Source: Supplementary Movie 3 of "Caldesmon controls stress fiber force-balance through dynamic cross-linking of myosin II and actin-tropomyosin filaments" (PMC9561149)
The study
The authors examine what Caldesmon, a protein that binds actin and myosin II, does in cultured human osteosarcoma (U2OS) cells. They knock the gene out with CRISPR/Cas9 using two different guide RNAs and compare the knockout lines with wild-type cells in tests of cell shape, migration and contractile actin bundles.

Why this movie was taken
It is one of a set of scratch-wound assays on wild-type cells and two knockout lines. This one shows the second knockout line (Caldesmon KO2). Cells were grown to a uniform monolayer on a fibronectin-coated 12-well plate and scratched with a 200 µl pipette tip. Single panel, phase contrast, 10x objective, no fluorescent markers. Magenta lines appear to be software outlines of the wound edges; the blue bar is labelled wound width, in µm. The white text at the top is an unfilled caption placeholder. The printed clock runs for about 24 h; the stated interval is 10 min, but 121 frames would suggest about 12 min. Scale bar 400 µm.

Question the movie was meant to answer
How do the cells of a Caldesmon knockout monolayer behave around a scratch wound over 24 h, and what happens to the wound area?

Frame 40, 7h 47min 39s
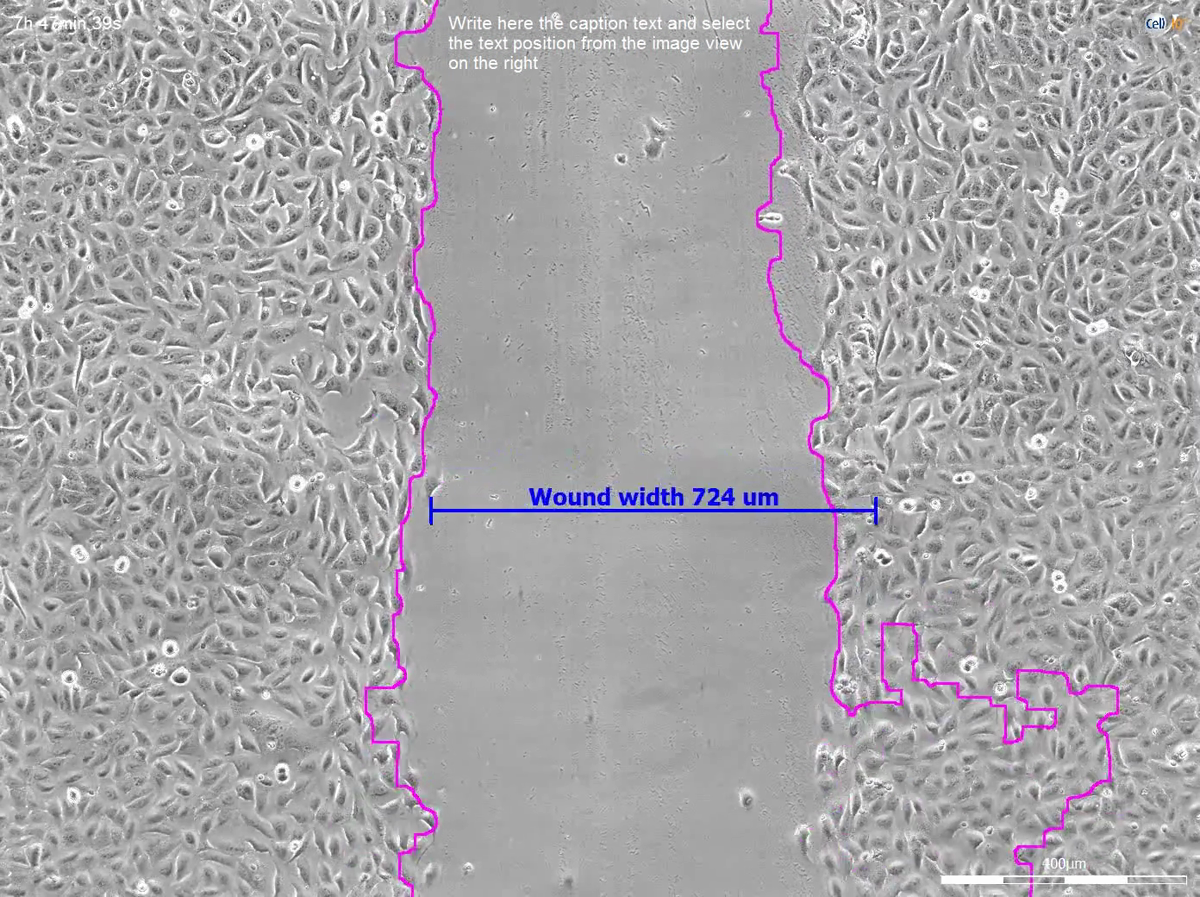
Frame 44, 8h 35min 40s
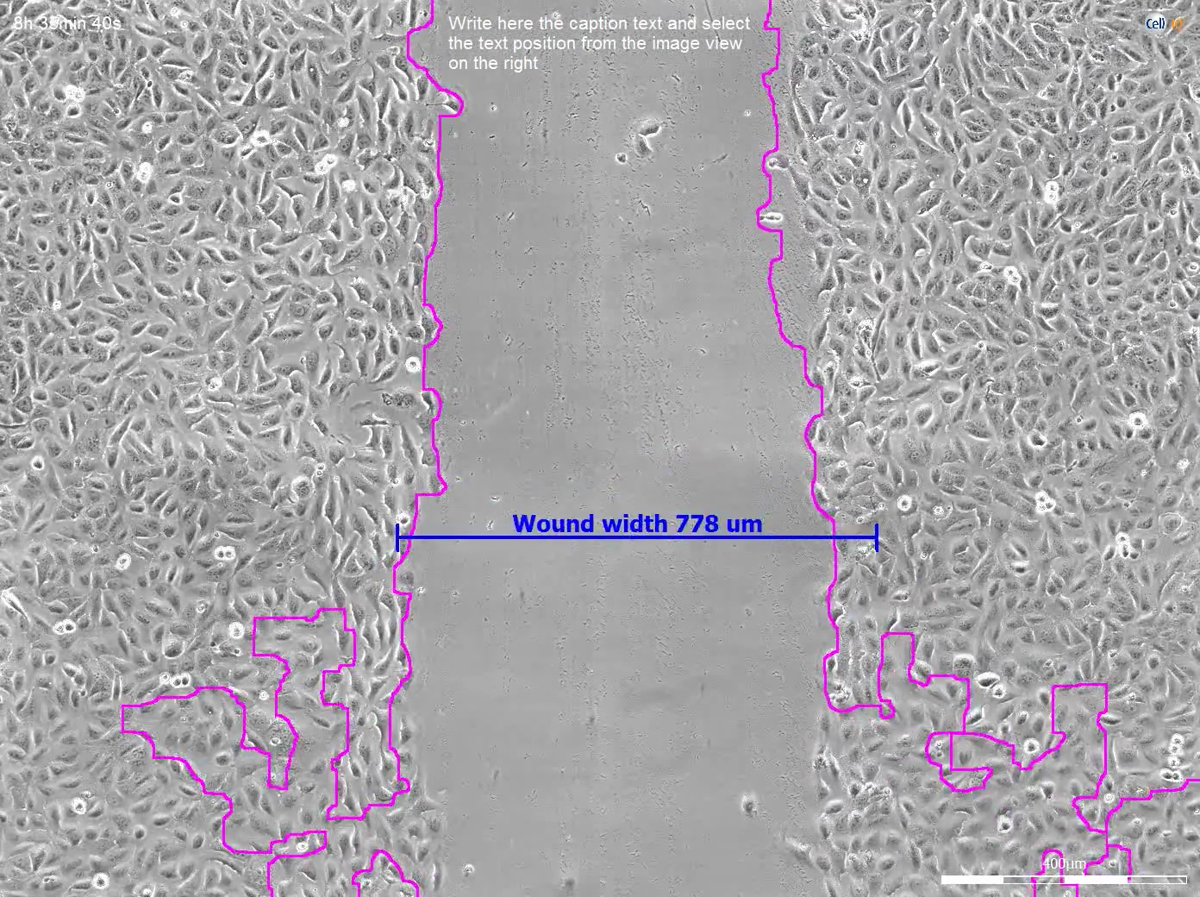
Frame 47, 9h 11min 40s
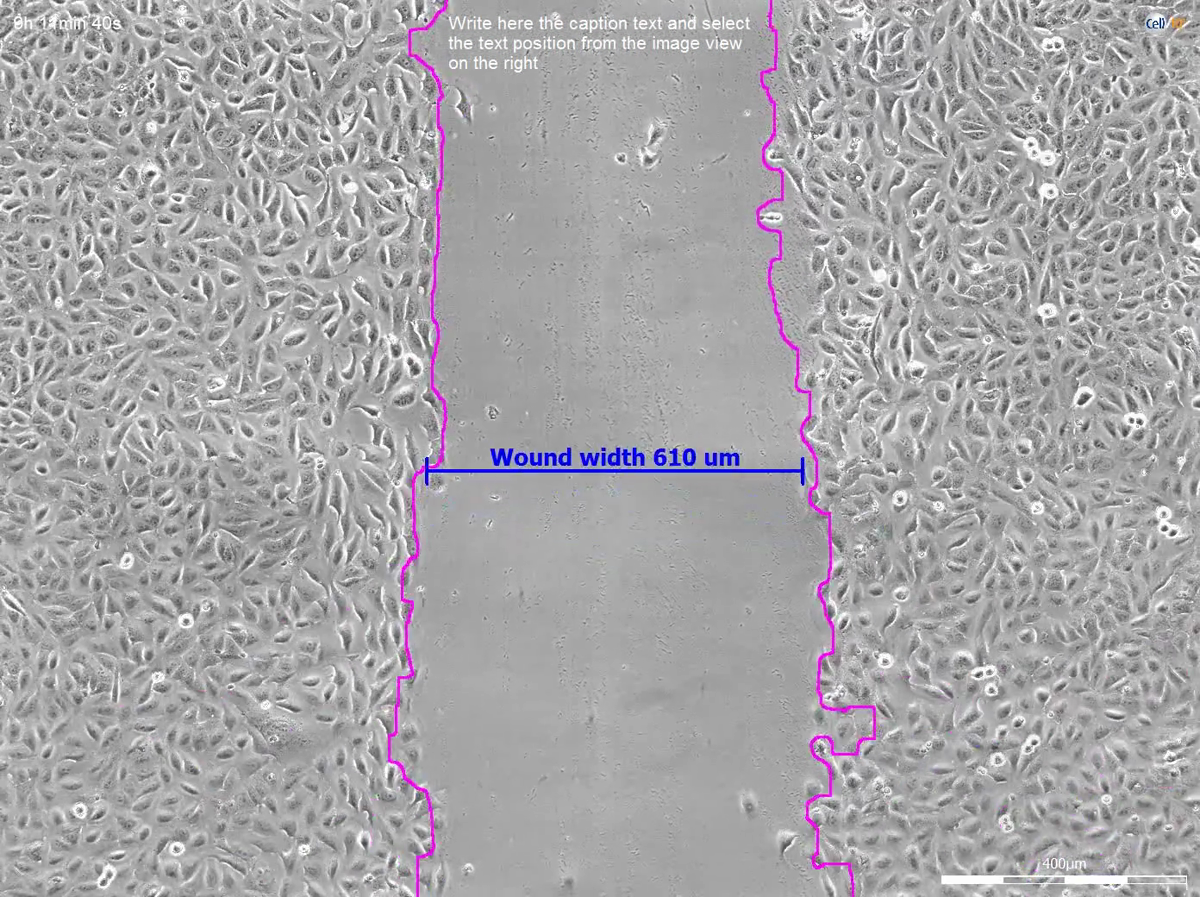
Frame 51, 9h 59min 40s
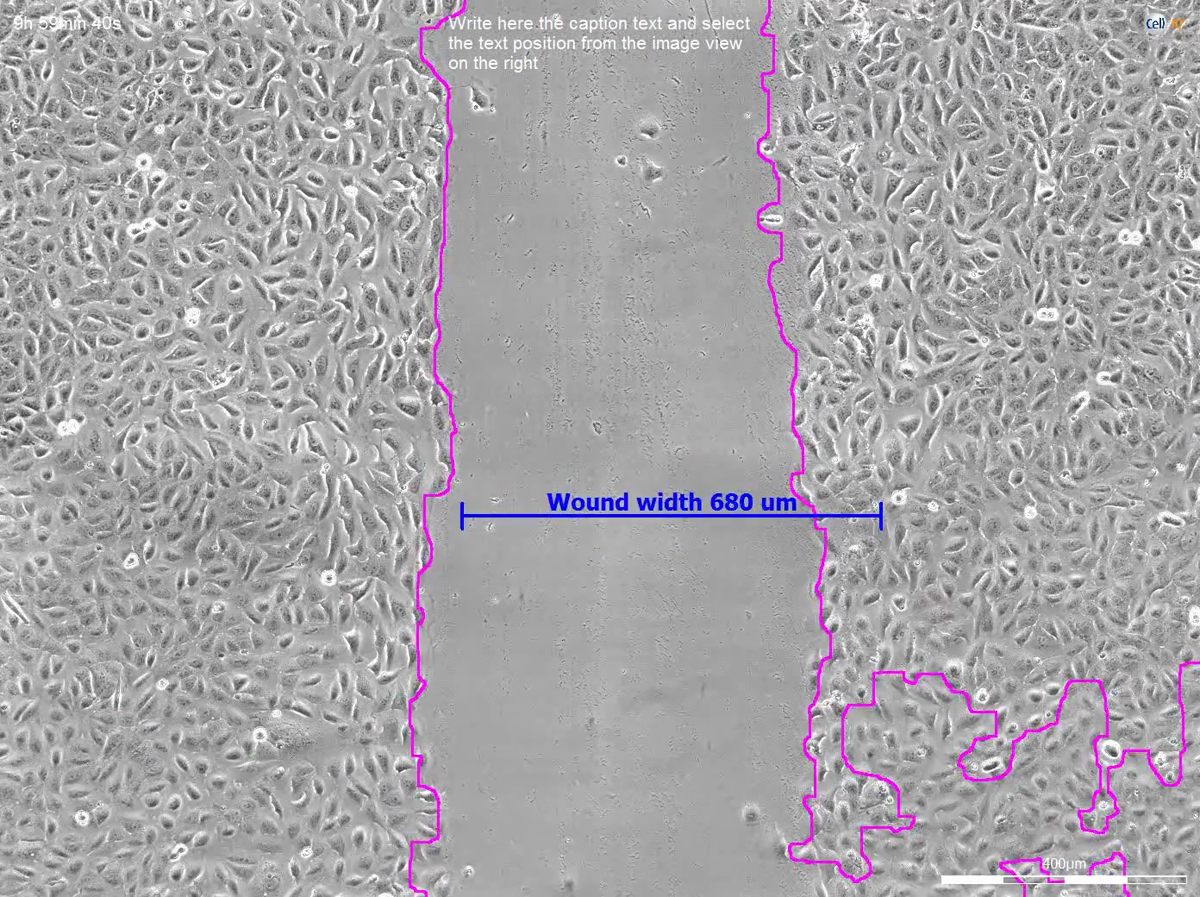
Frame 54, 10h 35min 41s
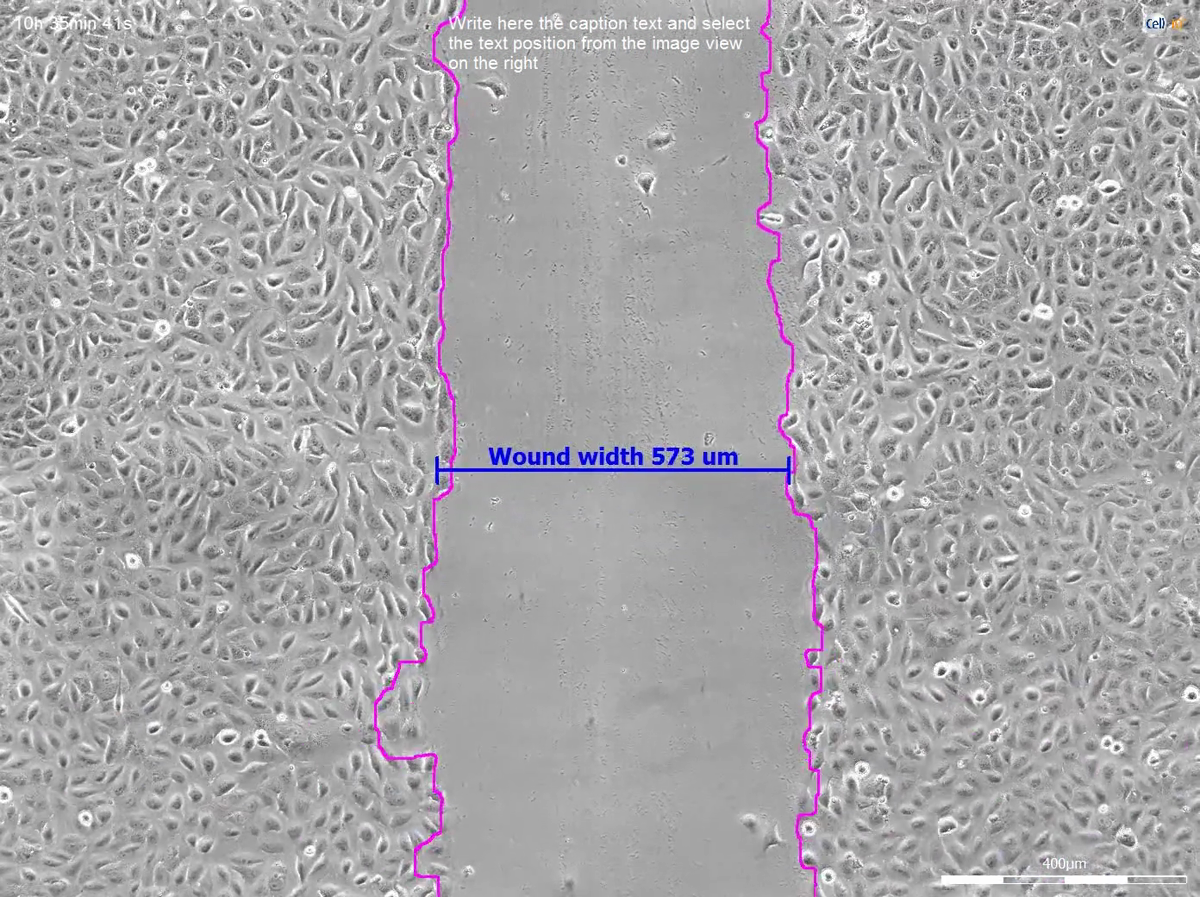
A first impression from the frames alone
A small granular body crosses about 400 µm of bare substrate on a nearly straight path at about 4 µm/min. Seen: a small granular body near the leading margin at frame 47 lies progressively farther across the gap at frames 49, 51, 52, 54 and 55. It covers roughly 400 µm in about 96 min with little change of heading, and is not seen in the gap at frame 59. Spread cells move about 10-30 µm/h, so it is at least ten times faster. Earlier notes called it passive drift, but the steady heading, roughly constant size and sharp focus leave other options. Established: anucleate fragments and amoeboid cells can glide at several µm/min. Inference: it could be a motile cytoplast pinched from a border cell, a bleb-driven cell, or debris carried by convection or plate motion. It starts near the sparse, cell-shedding stretch of margin, which makes a shed fragment worth testing.

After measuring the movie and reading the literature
Loose debris drifts across a cell-culture wound
One tiny granular clump really does cross the scratch in a straight line, but it was already travelling over the cell sheet beforehand and six other loose specks in the same movie head the same way, so it is probably debris carried by the culture medium rather than a crawling cell piece.

The tests that would settle this cannot be run: there is no nuclear dye or membrane label, and 12 min sampling is too slow to see rolling. Two tests I could run did not favour drift. The body's steps do not rise and fall with those of two particles moving at the same time (rho 0.17, n=8; 0.6, n=5; neither significant), and it does not leave focus.

The body itself is real. In 9 of 9 frames from 47 to 55 of the Caldesmon KO2 movie one granular clump, 27-32 µm across, lies farther right in the bare gap. It covers about 400 µm in 96 min, at 4.3 µm/min and straightness 0.96, while the substrate shifts by no more than about 3 px. Cells in the paper average about 20-30 µm/h (Fig. 3e). The first reader's description stands.

The suggestion of a motile fragment shed by a border cell is not supported. First, the clump was not born at the margin. By eye it can be followed in 7 of 7 frames, 40-46, over the left monolayer, starting about 240 µm behind the edge and moving right at about 3.5 µm/min. Second, it shares a direction with other loose matter. Six of six other fast movers in this movie, five linked automatically and one by hand, go left to right (p=0.016 if independent). Two overlap it in time: a rod at 9 degrees and a bright particle at 5 degrees, against 7-10 for the clump. Speeds differ (2.5, 5.5 and 4.3 µm/min), so they share heading, not velocity. The stricter linking gave five tracks, against none in twenty frame-shuffled controls. Third, it shows no lasting front, its long axis changes from frame to frame, and it halts at the right margin at frames 56-61.

One of two other movies opened has a comparable fast speck (KO1); wild type has none that passes. With one well per genotype this says nothing about Caldesmon.

The paper and its supplements do not mention such bodies. The nearest paper opened, PMC7996888, warns that dead-cell pieces in a scratch can be taken as cell front; here too the outline encloses the clump at frames 46 and 56. Nothing of biological substance is left as new.

I conclude passive drift of debris, about 90% likely. What drives it, why speeds differ, and whether the clump is alive are untested.

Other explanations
1) Motile cell fragment (cytoplast), about 0.04. For: straight, in focus, stops at cells, steps not locked to other particles; speed of several µm/min is plausible for fragments (established knowledge, not tested). Against: already about 150 px (about 240 µm) behind the margin at f40 and on top of cells, so not pinched from a border cell; no lasting polarity; heading shared by 6 of 6 small specks and rods. 2) Bleb-driven or amoeboid cell, about 0.04. For: lumpy, changing outline, in focus, size 27-32 µm. Against: same direction evidence. 3) Different bodies in successive frames, about 0.01: size and texture agree in 9 of 9 frames, one body per frame. 4) Stage or registration jump, <0.01: substrate shift under about 3 px.

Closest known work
PMC7996888 (opened by passages), nearest: phase-contrast scratch assay noting that pieces of dead cells in the wound can be taken as part of the cell front. Same: loose material in a scratch disturbs edge detection; here the outline encloses the body at f46 and f56. Differs: does not track its drift. PMC11355451 (opened by passages): stage relocation causes whole-frame drift; here the background is fixed. PMC12341899 (opened by passages): Amoeba proteus cytoplasts crawl at a median 1.34 µm/s with directionality 0.60; shows enucleated cells can move, but a different organism and about 20 times faster. Searches for debris drift in wells and shed motile cytoplasts gave no direct match. What is left as new: only this one track; nothing of biological substance.

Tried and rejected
Step-by-step co-motion was tested and not found. Defocus was tested and not found. First detection script returned no output, redone in checks. Many detections are compression or focus noise on scratched substrate; persistent spots were removed before linking. The f13-25 track is visually convincing only for f13-16 and f11-19 was not inspected by eye. Tracks under 10 px/frame were not used. The wild-type 4-point track was rejected. No nuclear or membrane marker exists, so cell identity cannot be tested.

